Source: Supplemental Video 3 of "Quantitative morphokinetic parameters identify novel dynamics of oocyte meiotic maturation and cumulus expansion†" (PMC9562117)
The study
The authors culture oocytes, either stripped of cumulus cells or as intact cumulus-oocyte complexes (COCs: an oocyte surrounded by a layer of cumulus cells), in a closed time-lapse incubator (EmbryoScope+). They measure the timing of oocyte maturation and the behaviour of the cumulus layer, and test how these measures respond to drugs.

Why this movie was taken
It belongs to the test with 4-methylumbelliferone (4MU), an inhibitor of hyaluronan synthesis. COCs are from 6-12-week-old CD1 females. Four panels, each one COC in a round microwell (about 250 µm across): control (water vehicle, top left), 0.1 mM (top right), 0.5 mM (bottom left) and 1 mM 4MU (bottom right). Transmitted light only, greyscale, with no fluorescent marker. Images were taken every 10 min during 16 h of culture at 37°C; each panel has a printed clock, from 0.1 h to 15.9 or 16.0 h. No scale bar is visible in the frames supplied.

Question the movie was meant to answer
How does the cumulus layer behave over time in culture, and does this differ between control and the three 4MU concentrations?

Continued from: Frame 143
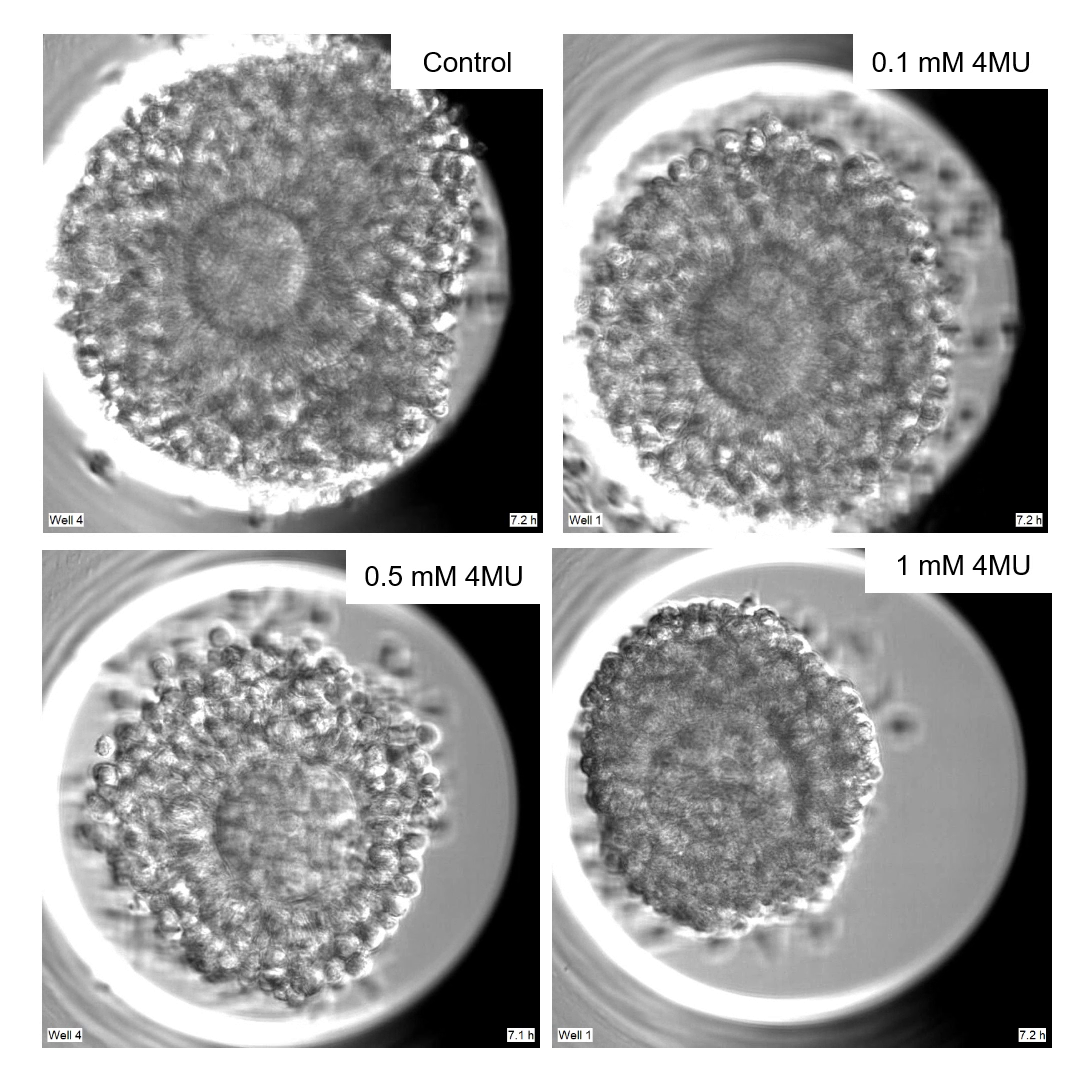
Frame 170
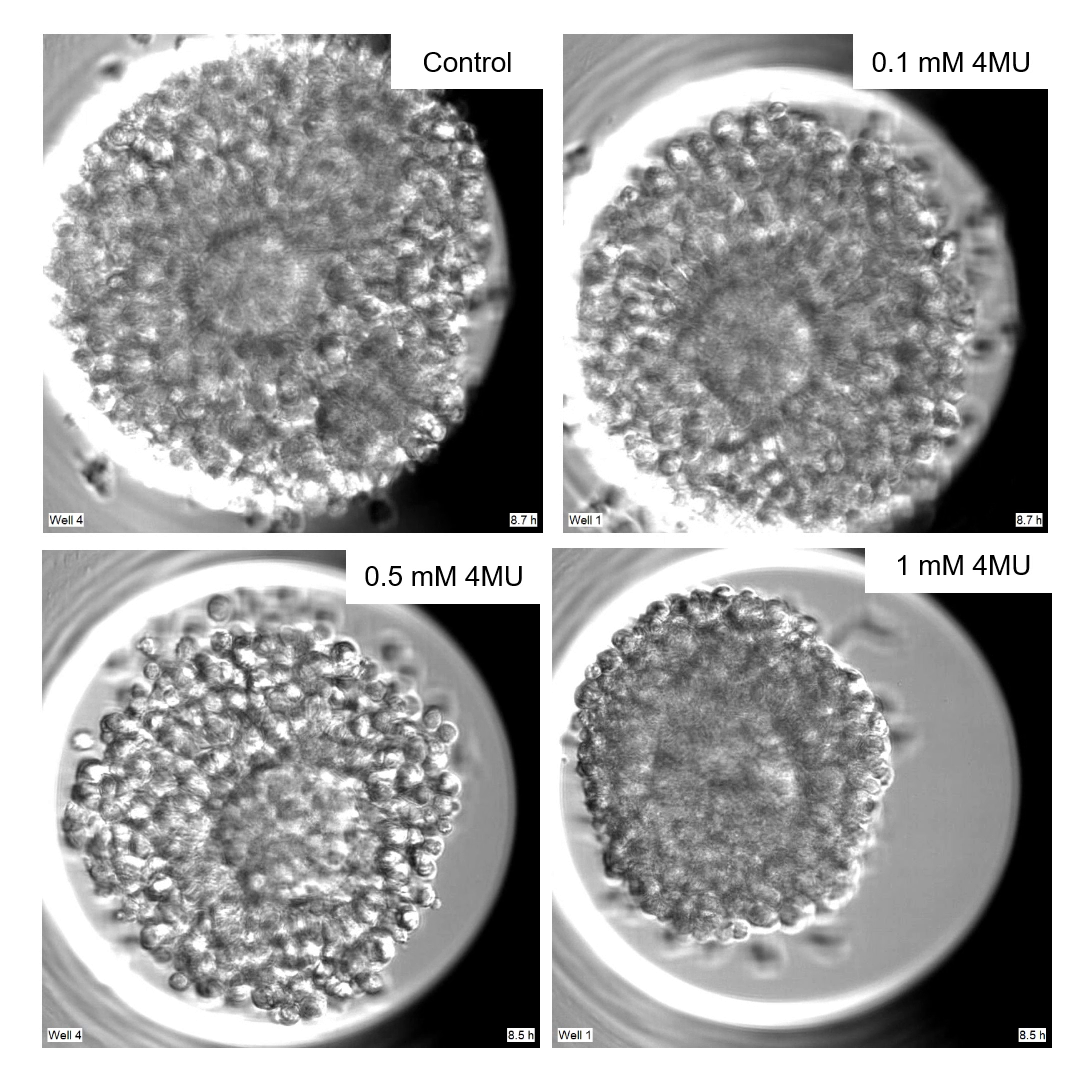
The 0.5 mM complex keeps expanding quickly. Its cumulus widens by roughly another tenth, gaps open between rounded cells through most of the layer, and its edge overtakes many of the floor cells that crawled out earlier. The gain is steady rather than sudden, as expected if hyaluronan accumulates and swells gradually. The 0.1 mM cumulus also pushes its edge outward, and its rim cells stand farther apart. The control gains little because it nearly fills the well. One lower patch of its cumulus becomes distinct as a dense cluster, perhaps cells that have loosened less than their neighbours.

At 1 mM loosening becomes clear along the rim: rounded cells now give it a cobbled edge nearly all round and the mass widens by about 5%, while the interior stays packed. This could be a late, weak start to expansion, or only reduced adhesion at the surface. Its remaining floor cells now look longer and flatter, consistent with attachment and crawling.

The 1 mM nucleolus-like body fades soon after 7.3 h as the cumulus image over the oocyte blurs, so its loss cannot be read as germinal vesicle breakdown. Meiotic stage is now unreadable in all four oocytes.

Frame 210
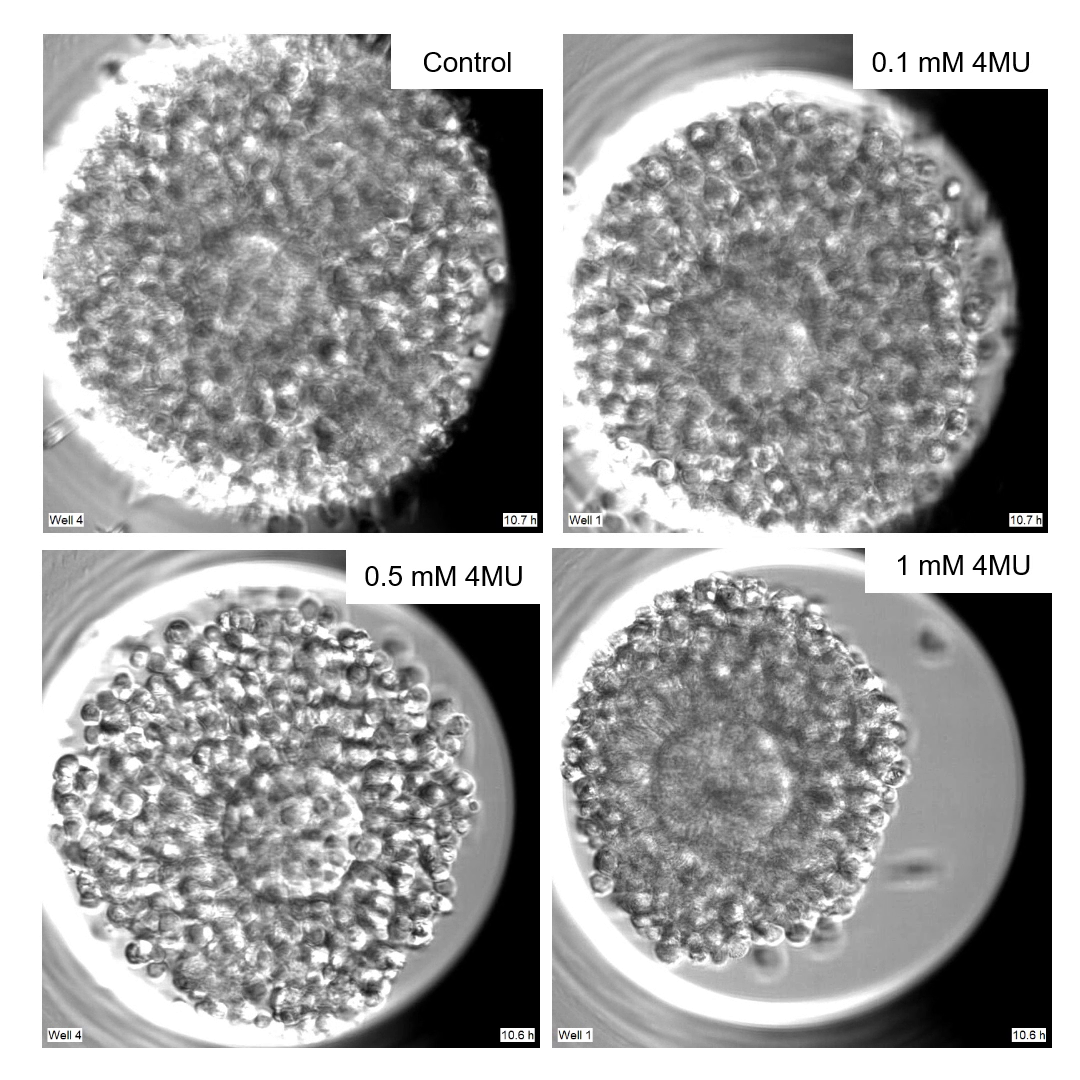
The 1 mM cumulus now begins genuine expansion, resolving the earlier doubt about surface loosening. Its mass widens by roughly another tenth, rim cells separate two or three deep, and inner cells take on the radial grain seen earlier at lower doses. Even this dose therefore seems to delay and weaken expansion rather than abolish it, perhaps because residual hyaluronan synthesis slowly builds matrix or 4MU is gradually metabolised. A couple of its floor cells crawl free over open floor, alternately elongating and rounding, so cells here can migrate individually.

The 0.5 mM complex still expands, but by less than a tenth, as its edge nears the wall. Control and 0.1 mM gain little width, yet their cells continue to separate; the control's dense lower patch breaks up into individual cells, supporting delayed local loosening.

The 1 mM oocyte's outline sharpens without a clear nucleolus-like body. This is compatible with germinal vesicle breakdown, but overlying cumulus prevents calling it; meiotic stage also remains unreadable in the others.

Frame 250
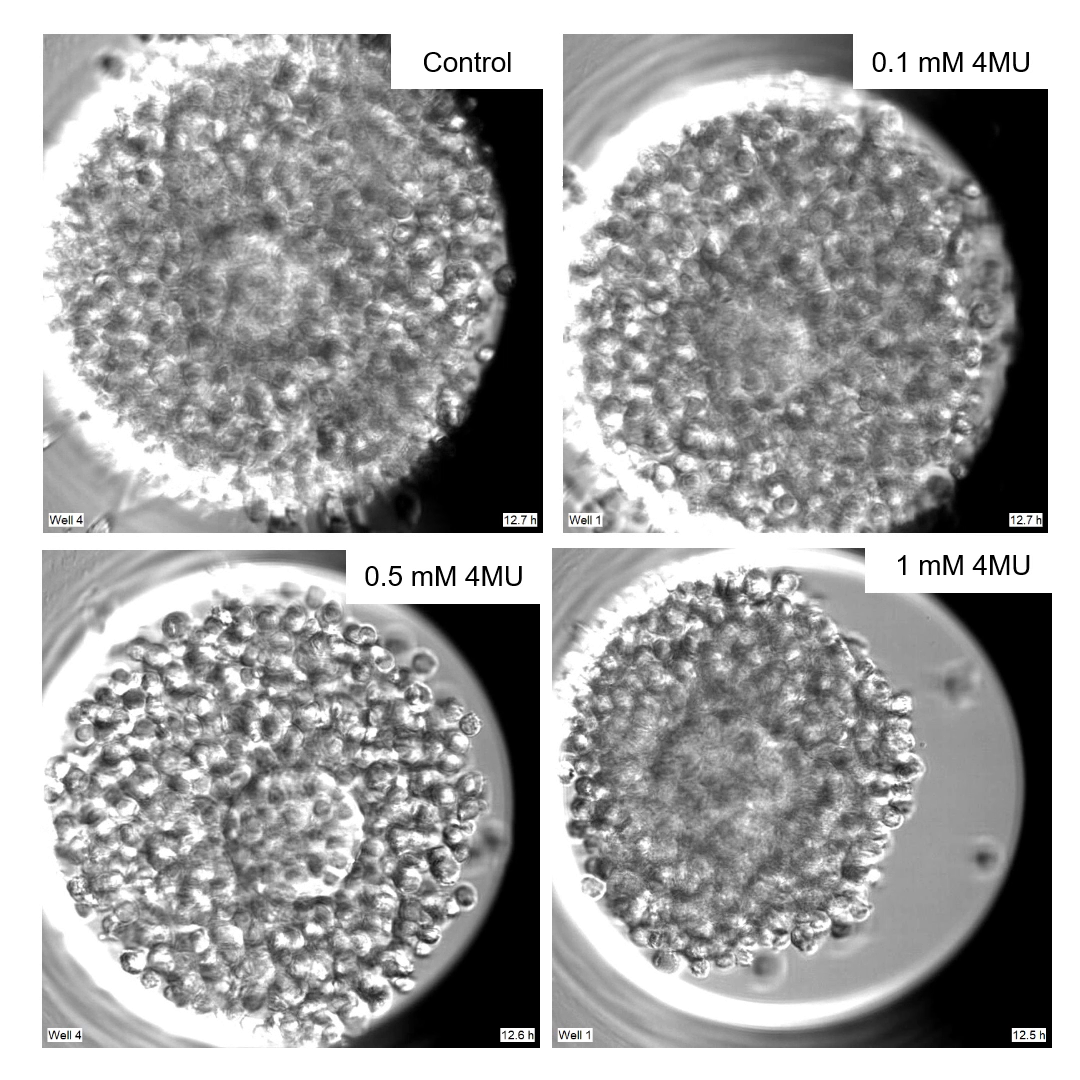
Cumulus expansion is now slowing in every complex. In the control and 0.1 mM wells the outer edges hardly move, but rim cells still drift and the 0.1 mM layer looks slightly looser. Confinement by the wall hides part of any further growth. At 0.5 mM, the rounded cells separate a little more and the mass widens by only a few percent, so its late, fast phase is ending.

The 1 mM cumulus gains roughly 5% in width, mostly toward open floor, and its rim cells stand out more clearly while the interior stays crowded. With free space on that side, the wall alone cannot explain this modest gain; limited hyaluronan probably contributes. In other work on mouse COCs, hyaluronan synthesis is transient, so a late start may leave too little time to catch up.

Two free cells there keep migrating; one rounds up from an elongated shape as it nears the wall. The 1 mM oocyte blurs again, so its earlier sharper outline was probably only focus, and meiotic stage remains unreadable in all four.

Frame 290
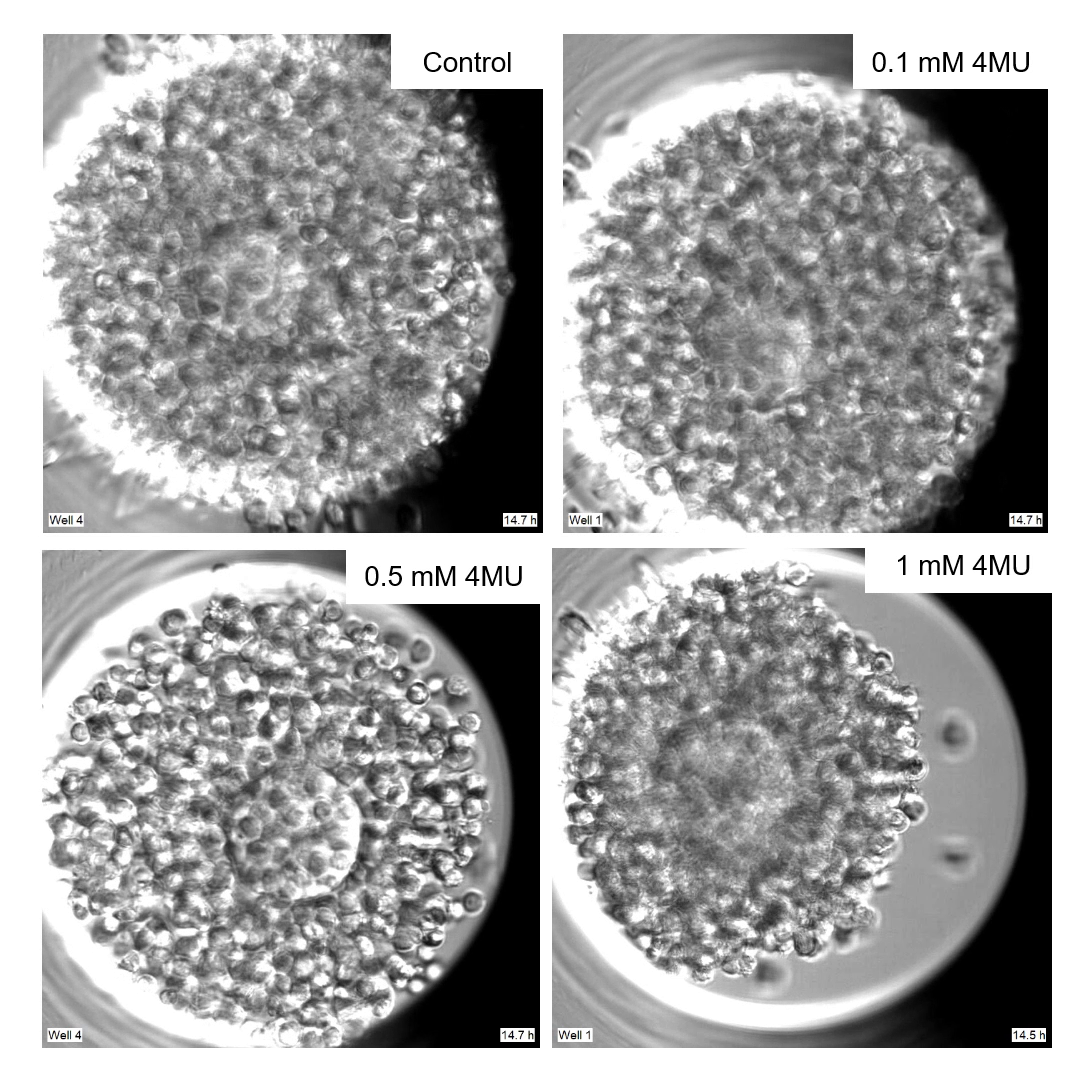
Cumulus expansion has nearly reached a plateau in all four complexes; what continues is mostly local rearrangement. In control and 0.1 mM the outer edge stays put, but rounded cells become easier to separate deeper in, including over and beside the oocyte. This could be slow loosening of the inner layer, though a focus change would look similar. At 0.5 mM the mass barely widens, while a few rim cells drift apart, probably in a soft matrix with weak cell-cell contacts.

The 1 mM cumulus gains at most a few percent despite open floor beside it, which supports a limit in the complex itself, probably too little hyaluronan, rather than in the well. Its free cells keep crawling, and one turns back from the wall. Elongated bodies also appear beyond its rim, probably cells climbing out, as a crawling cell does outside the 0.5 mM well. So 4MU does not abolish motility even at these doses.

No polar body can be identified; meiotic stage remains unreadable.

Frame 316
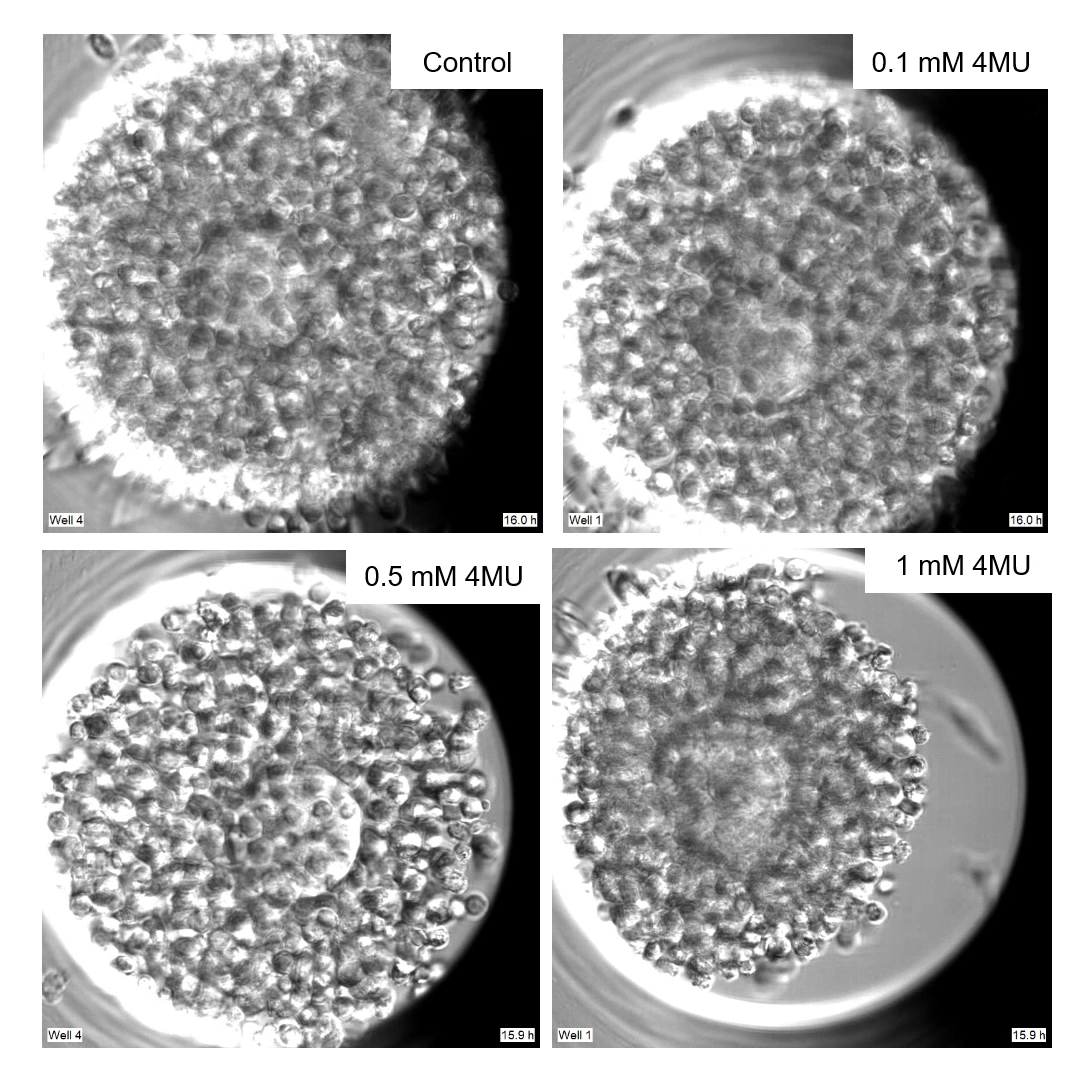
Cumulus expansion has now stopped, or nearly so, in all four complexes: no outer edge moves measurably in this last stretch. The 1 mM mass holds its width beside open floor, so the wall cannot be what stops it; its matrix production has probably ended or become too weak to push cells farther. Its rim cells are loosened while the interior stays crowded, whereas 0.5 mM ends with cells well separated through most of its layer. Crowding alone is a weak guide, since the larger control also looks crowded where its cumulus is thick.

Motility outlasts expansion. Both free cells at 1 mM change from rounded to elongated early on, and one then stretches into a long spindle, showing that they remain active. Single cells also lie outside the other wells, probably having climbed out.

Overall, 0.1 mM resembles control, 0.5 mM starts later but expands strongly, and 1 mM expands latest and least. The 0.5 mM course lies within the spread of the study's untreated complexes, while the 1 mM complex, only about a quarter wider than at the start, stays below all of them. This fits slowed hyaluronan synthesis at the highest dose, but hyaluronan was not imaged and each dose has one complex. Meiotic outcome remains unreadable.

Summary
Cumulus cells expand by secreting hyaluronan, which (from other work) proteins crosslink into a swelling gel; 4MU limits hyaluronan synthesis [PMC7326567]. All four complexes start compact at 0.1 h. Cumulus cells first appear to crawl out over the well floor, by about 1 h in control and 0.1 mM, 1.8 h at 0.5 mM and 2.2-2.4 h at 1 mM, where outgrowth stays sparse until it fringes much of the edge from about 6.5 h. Expansion follows: control and 0.1 mM enlarge clearly from about 3 h, their rims loosen by about 5 h, and separation spreads inward until they nearly fill their wells. The 0.5 mM cumulus loosens at about 5-6 h and expands fastest from about 5 to 8.5 h. The 1 mM cumulus draws in its flap, stays compact to about 7 h, then loosens at the rim from 7 to 8.7 h and widens clearly by 10.7 h. Expansion slows in all four after 12 h and has largely stopped by 16 h, while single cells keep moving. Nucleolus-like bodies suggest prophase I until about 6.4 h at 0.5 mM and 7.3 h at 1 mM; later meiotic stage is unreadable.

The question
The movie answers partly. Within these four complexes, 0.1 mM resembles control, 0.5 mM starts later but expands strongly, and 1 mM expands latest and least. The 7.2 h frame shows it best, with control, 0.1 and 0.5 mM loosened and 1 mM still compact. Sixteen untreated complexes in the study's first movie give the missing scale. By about 7 h they have widened by roughly 16-47%; 0.5 mM, at about a third, falls inside that range, while 1 mM, at about a tenth, falls below all of them. It still does at 16 h, about a quarter wider against at least 35%, despite open floor beside it. So a slower, weaker expansion at 1 mM is well supported for this complex, but the apparent 0.5 mM delay may be ordinary variation. Expansion was not blocked at any dose. One complex per dose, unequal starting sizes, confining wells and no hyaluronan signal leave a general dose effect and its mechanism open.

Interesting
First, floor outgrowth precedes expansion, and at 1 mM cells leave the complex for hours while the mass stays compact, so migration does not need an expanded matrix. Outgrowth starts later at the two higher doses, but untreated complexes start anywhere from about 1 h to later than 4 h, so I have low confidence that 4MU causes the delay. Focusing on the floor in replicate wells, with hyaluronidase or added hyaluronan, would test it.

Second, expansion at 1 mM starts late yet proceeds. Matrix may build slowly to a threshold, or cells may metabolise 4MU and escape it. I am fairly sure of the delay here, unsure which explanation holds. Replenishing 4MU midway, measuring its concentration and staining hyaluronan over time would separate them.

Third, nucleolus-like bodies persist to about 6.4 h at 0.5 mM and 7.3 h at 1 mM. Mouse oocytes stripped of cumulus and filmed in the same system lose the germinal vesicle at about 0.9 h [PMC11099657]. Cumulus cells, 4MU or slower loss of cumulus-oocyte coupling might delay meiosis, but the control was unreadable and a vacuole could look similar, so confidence is low. DNA and lamin staining at fixed times, alongside 4MU-treated denuded oocytes, would test this.

